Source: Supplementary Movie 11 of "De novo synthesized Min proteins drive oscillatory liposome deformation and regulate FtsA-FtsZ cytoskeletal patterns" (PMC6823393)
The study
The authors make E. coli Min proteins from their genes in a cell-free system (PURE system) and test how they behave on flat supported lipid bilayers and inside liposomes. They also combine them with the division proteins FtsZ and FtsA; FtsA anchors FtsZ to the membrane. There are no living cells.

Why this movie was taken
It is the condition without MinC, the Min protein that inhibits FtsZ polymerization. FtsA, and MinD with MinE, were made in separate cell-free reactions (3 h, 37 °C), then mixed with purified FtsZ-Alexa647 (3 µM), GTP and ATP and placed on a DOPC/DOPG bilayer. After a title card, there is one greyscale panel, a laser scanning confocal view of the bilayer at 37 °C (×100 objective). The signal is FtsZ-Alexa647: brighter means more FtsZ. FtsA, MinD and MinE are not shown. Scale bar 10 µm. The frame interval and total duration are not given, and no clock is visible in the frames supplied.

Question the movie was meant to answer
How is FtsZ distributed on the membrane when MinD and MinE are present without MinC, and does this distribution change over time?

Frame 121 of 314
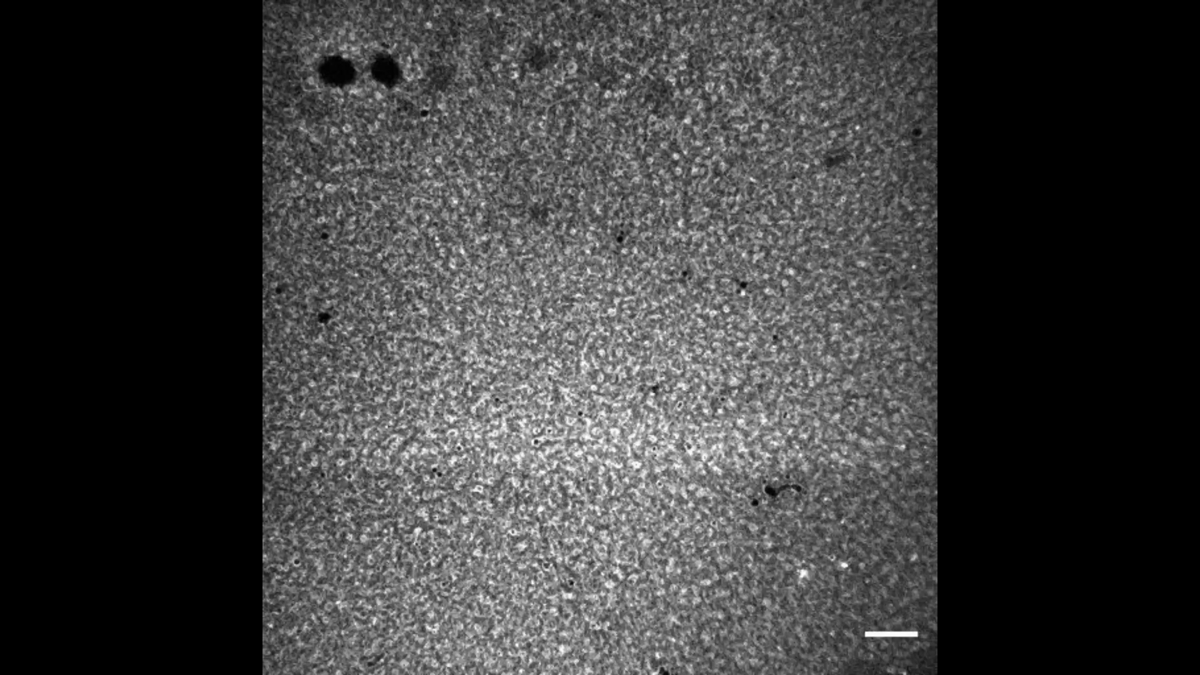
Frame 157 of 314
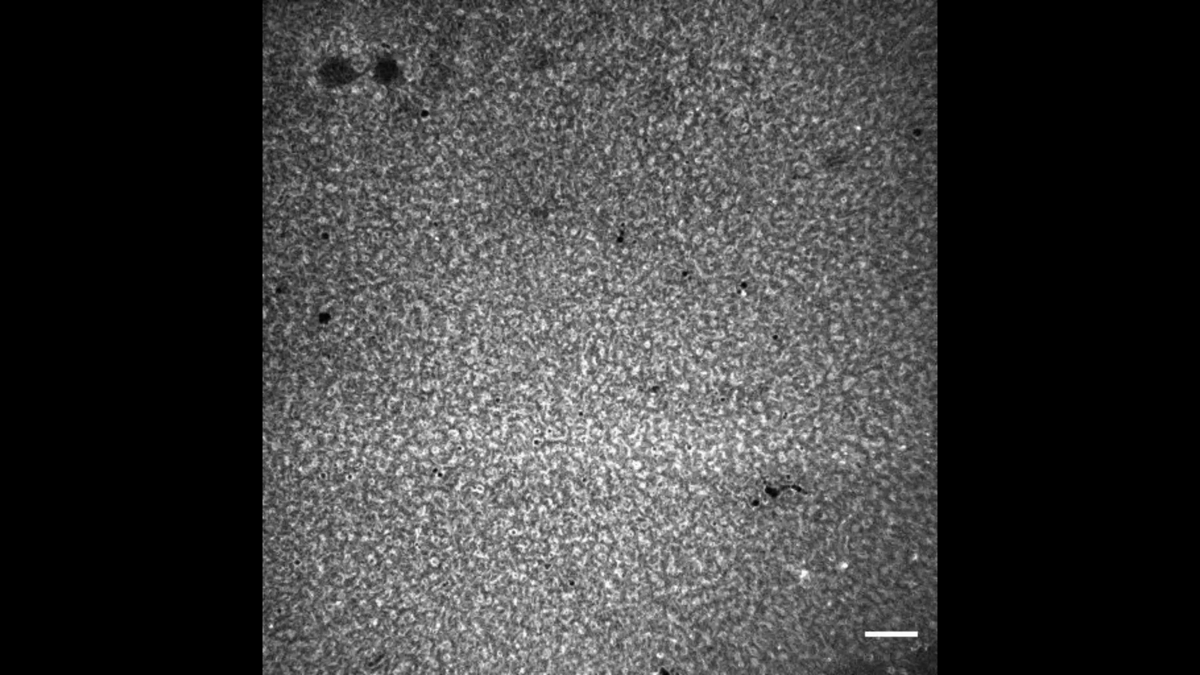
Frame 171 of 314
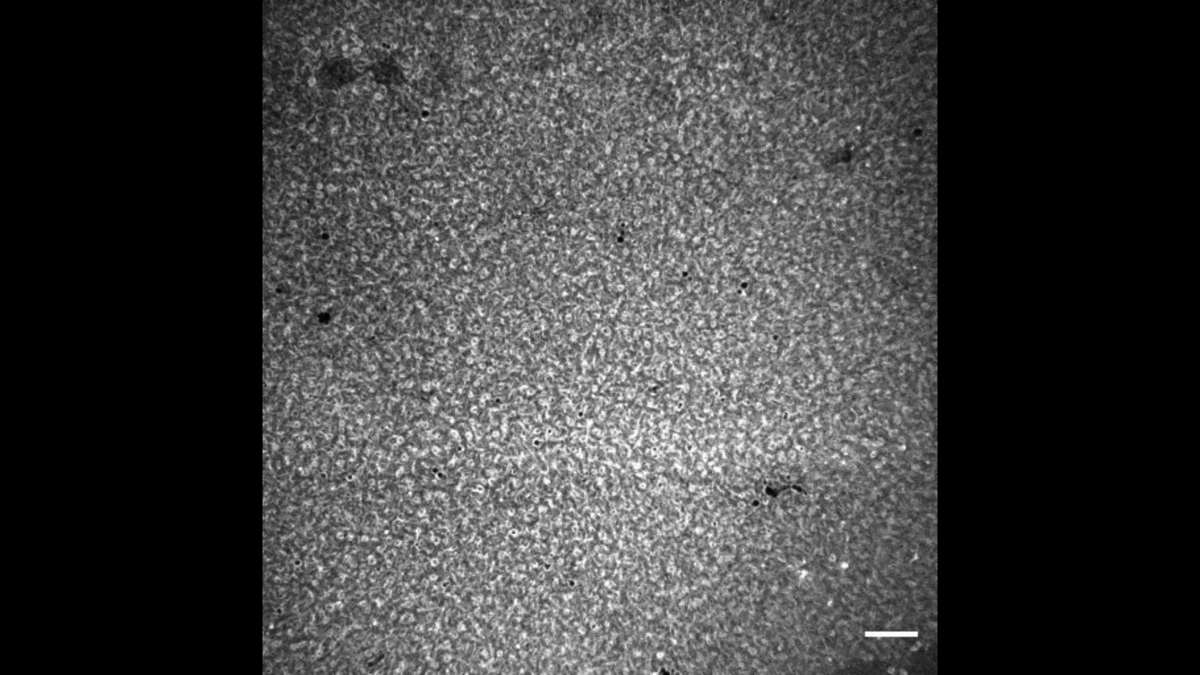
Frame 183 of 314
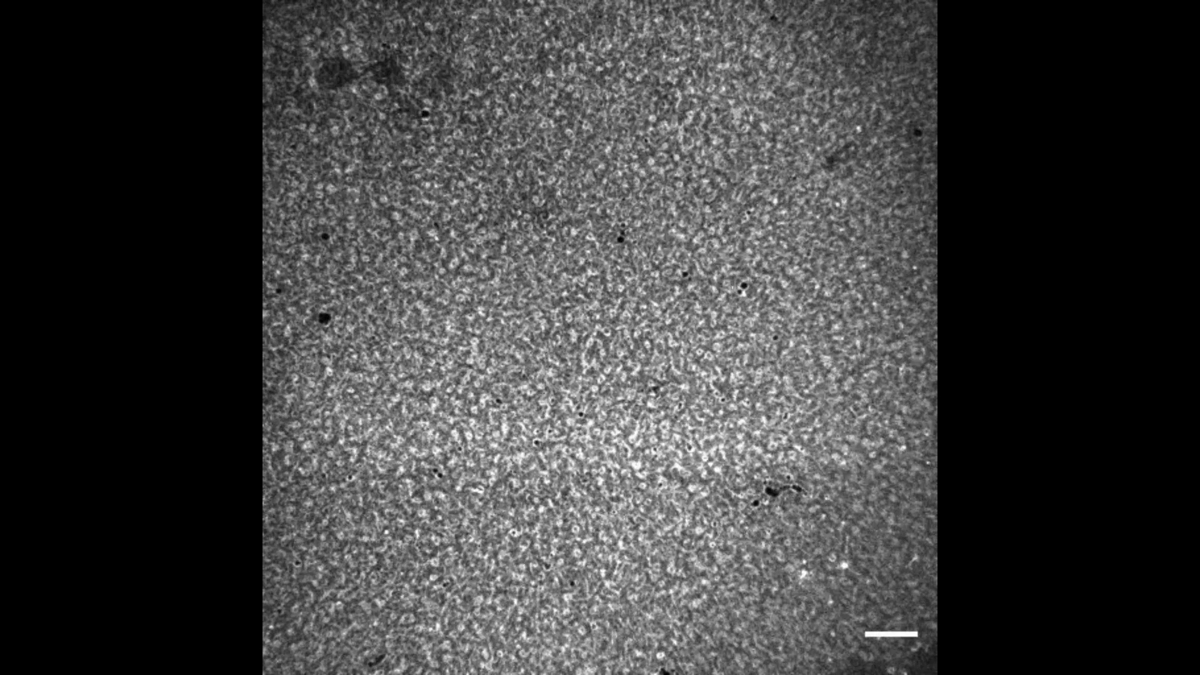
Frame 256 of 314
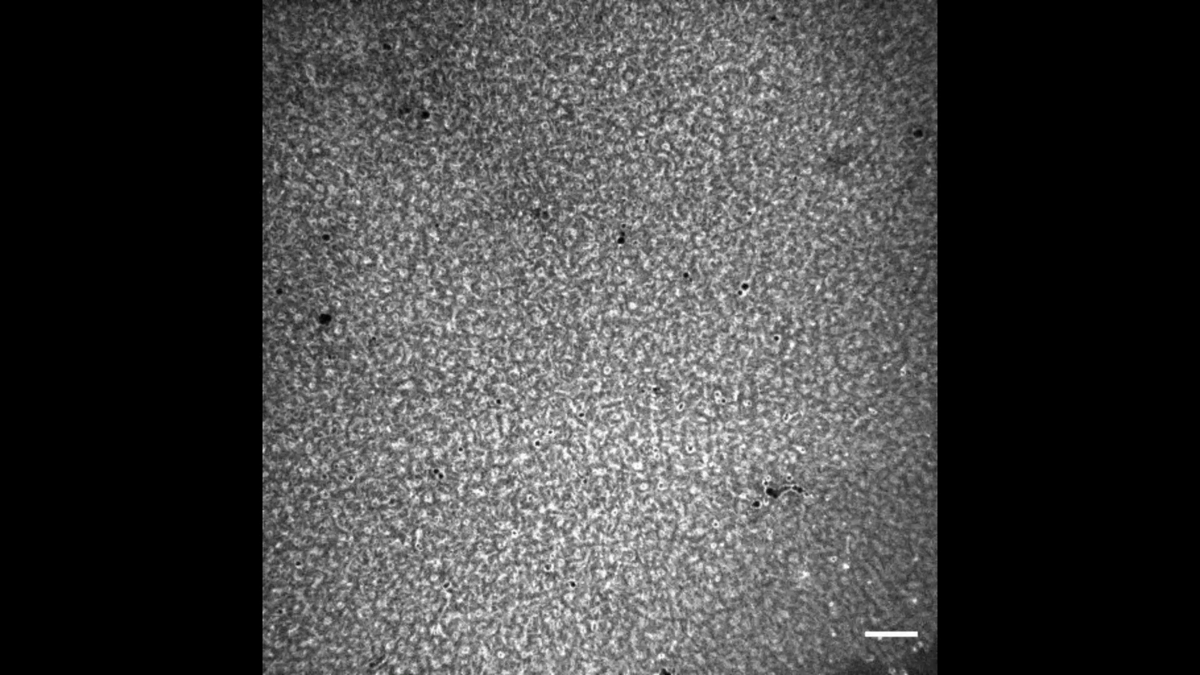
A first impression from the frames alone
FtsZ carries a repeating low-amplitude wave without MinC. Seen: FtsZ thins and refills in an ordered sequence from the left flank to the upper right, about five times, every 35-40 frames in most regions, with a fall of roughly 5-10%. Inference: an unseen MinDE wave lowers FtsA-FtsZ occupancy, most likely by MinD competing with FtsA for anionic membrane. This would mean MinC is not needed to couple the two systems, only to make the coupling strong. A later study with labelled MinD (PMC9262947) reports similar low-amplitude waves, so the effect is not wholly new. It is easy to miss by eye here, where the network looks uniform.

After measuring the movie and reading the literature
Faint FtsZ waves without MinC, already published
In one field of view, a faint brightness wave of about 8% from peak to trough travels through an apparently still FtsZ network made with MinD and MinE but no MinC, and the source paper itself reports this wave.

What cannot be tested comes first. MinD is not imaged, and the paper has no FtsZ time-lapse without MinD or MinE. The cause and mechanism of the wave are therefore inferred, and the evidence here is one field in one movie.

FtsZ on this bilayer looks like a uniform, still network, but its amount rises and falls in a travelling wave. After repeated video frames are removed, 177 of 182 blocks have their strongest period at 20-30 real frames, and all 182 exceed the shuffled level. The typical period is about 24 real frames, with five cycles. The median change is about 8% from peak to trough; 117 of 182 blocks fall in the reader's 5-10% range and 56 are larger. Phase moves smoothly from the left to the upper right, with a singularity on the left flank and a local wavelength near 118 µm. The whole-field mean and the scale bar barely change, so flicker and display scaling do not explain it. The observation is correct.

It is not new. The movie's title says that expressed MinDE imposes these FtsZ waves. The text reports dim waves without MinC and gives their wavelength and velocity, and Fig. 6d,e shows this field and a kymograph. It also proposes that MinD outcompetes short, transiently anchored filaments. Supplementary Figs. 12-15 show other conditions as stills and do not supply a no-wave control. The same group later labelled MinD and found low-amplitude FtsZ waves anticorrelated with it. Earlier work showed that MinDE patterns many peripheral proteins, and FtsA.

The reader's statement that MinC only strengthens coupling is partly supported. One Movie 10 field with MinC has about sixfold larger amplitude, but this compares one field with another, and the follow-up saw strong rearrangement by MinDE alone in most fields.

One small addition remains. The fine network texture is modulated by about 5% in variance and lags mean FtsZ by about 57 degrees, with a lag of 0-120 degrees in 171 of 182 blocks. Neither injected haze nor uniform dimming reproduces this. Against it, this period dominates the texture in only 95 of 182 blocks, and the lag changes with position and spatial scale. Filament assembly following the return of diffuse FtsZ is one untested reading; an optical effect is another.

Overall: a real wave, already reported and explained in the source paper. Interest is low.

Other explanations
1) Lamp, focus or display fluctuation: under 2%. Phase varies smoothly in space with a singularity, the scale bar is constant, and the whole-field mean barely changes. 2) Codec or repeated frames: under 1%. Repeats follow a three-frame cadence, the wave is about 37 file frames in 177 of 182 blocks, with a phase that moves across the field. 3) Intrinsic FtsA-FtsZ wave without MinDE: about 3%. It fits these pixels and cannot be excluded by this paper's movies; the follow-up ties such waves to labelled MinD. 4) Diffuse FtsZ over an entirely unchanged network: disfavoured; injected additive haze gives texture slope 0.09 and coherence 0.14, data 1.08 and 0.83. 5) Uniform dimming of everything: disfavoured; injected multiplicative wave gives slope 1.95 and lag -2 degrees, data 1.08 and -57. 6) Lateral transport by MinDE instead of competition: about 20-25%, not separable here; FtsZ-YFP-MTS bundles and vortices were not moved laterally.

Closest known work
Nearest: PMC6823393, the source (opened): same movie, same waves, same proposed competition. Next: PMC9262947 (opened): labelled MinD, low-amplitude FtsZ waves anticorrelated with MinDE and no MinC, plus sharper rearrangement and controls. PMC6158289 (opened): MinDE patterns generic peripheral proteins and full-length FtsA; FtsZ-YFP-MTS rings visibly regulated by MinDE alone, more strongly with MinC; the anchor differs. PMC9569390 (abstract only): five-protein division ring in vesicles. Left as new: only the amplitude number, the phase map and the tentative delay between mean FtsZ and network texture; the passages read in these papers do not report that delay.

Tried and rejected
Not runnable: MinD-FtsZ phase, omission of MinD or MinE, a second MinDE-only field. Checked drift, saturation, repeated frames, global flicker, scale bar and time-shuffled nulls. Time-shuffling destroys slow correlation, so it is a lenient null; smooth phase and five repeats carry more weight. Movie 10 was the positive control for measuring waves. Injected waves rejected both pure haze and pure uniform dimming. Against the texture lag: at 2-6 px it is -76 degrees with lower coherence, 0.62, and -55 at top against -106 at bottom; texture dominated by this period in only 95 of 182 blocks. One texture script returned no output and was replaced by a check.

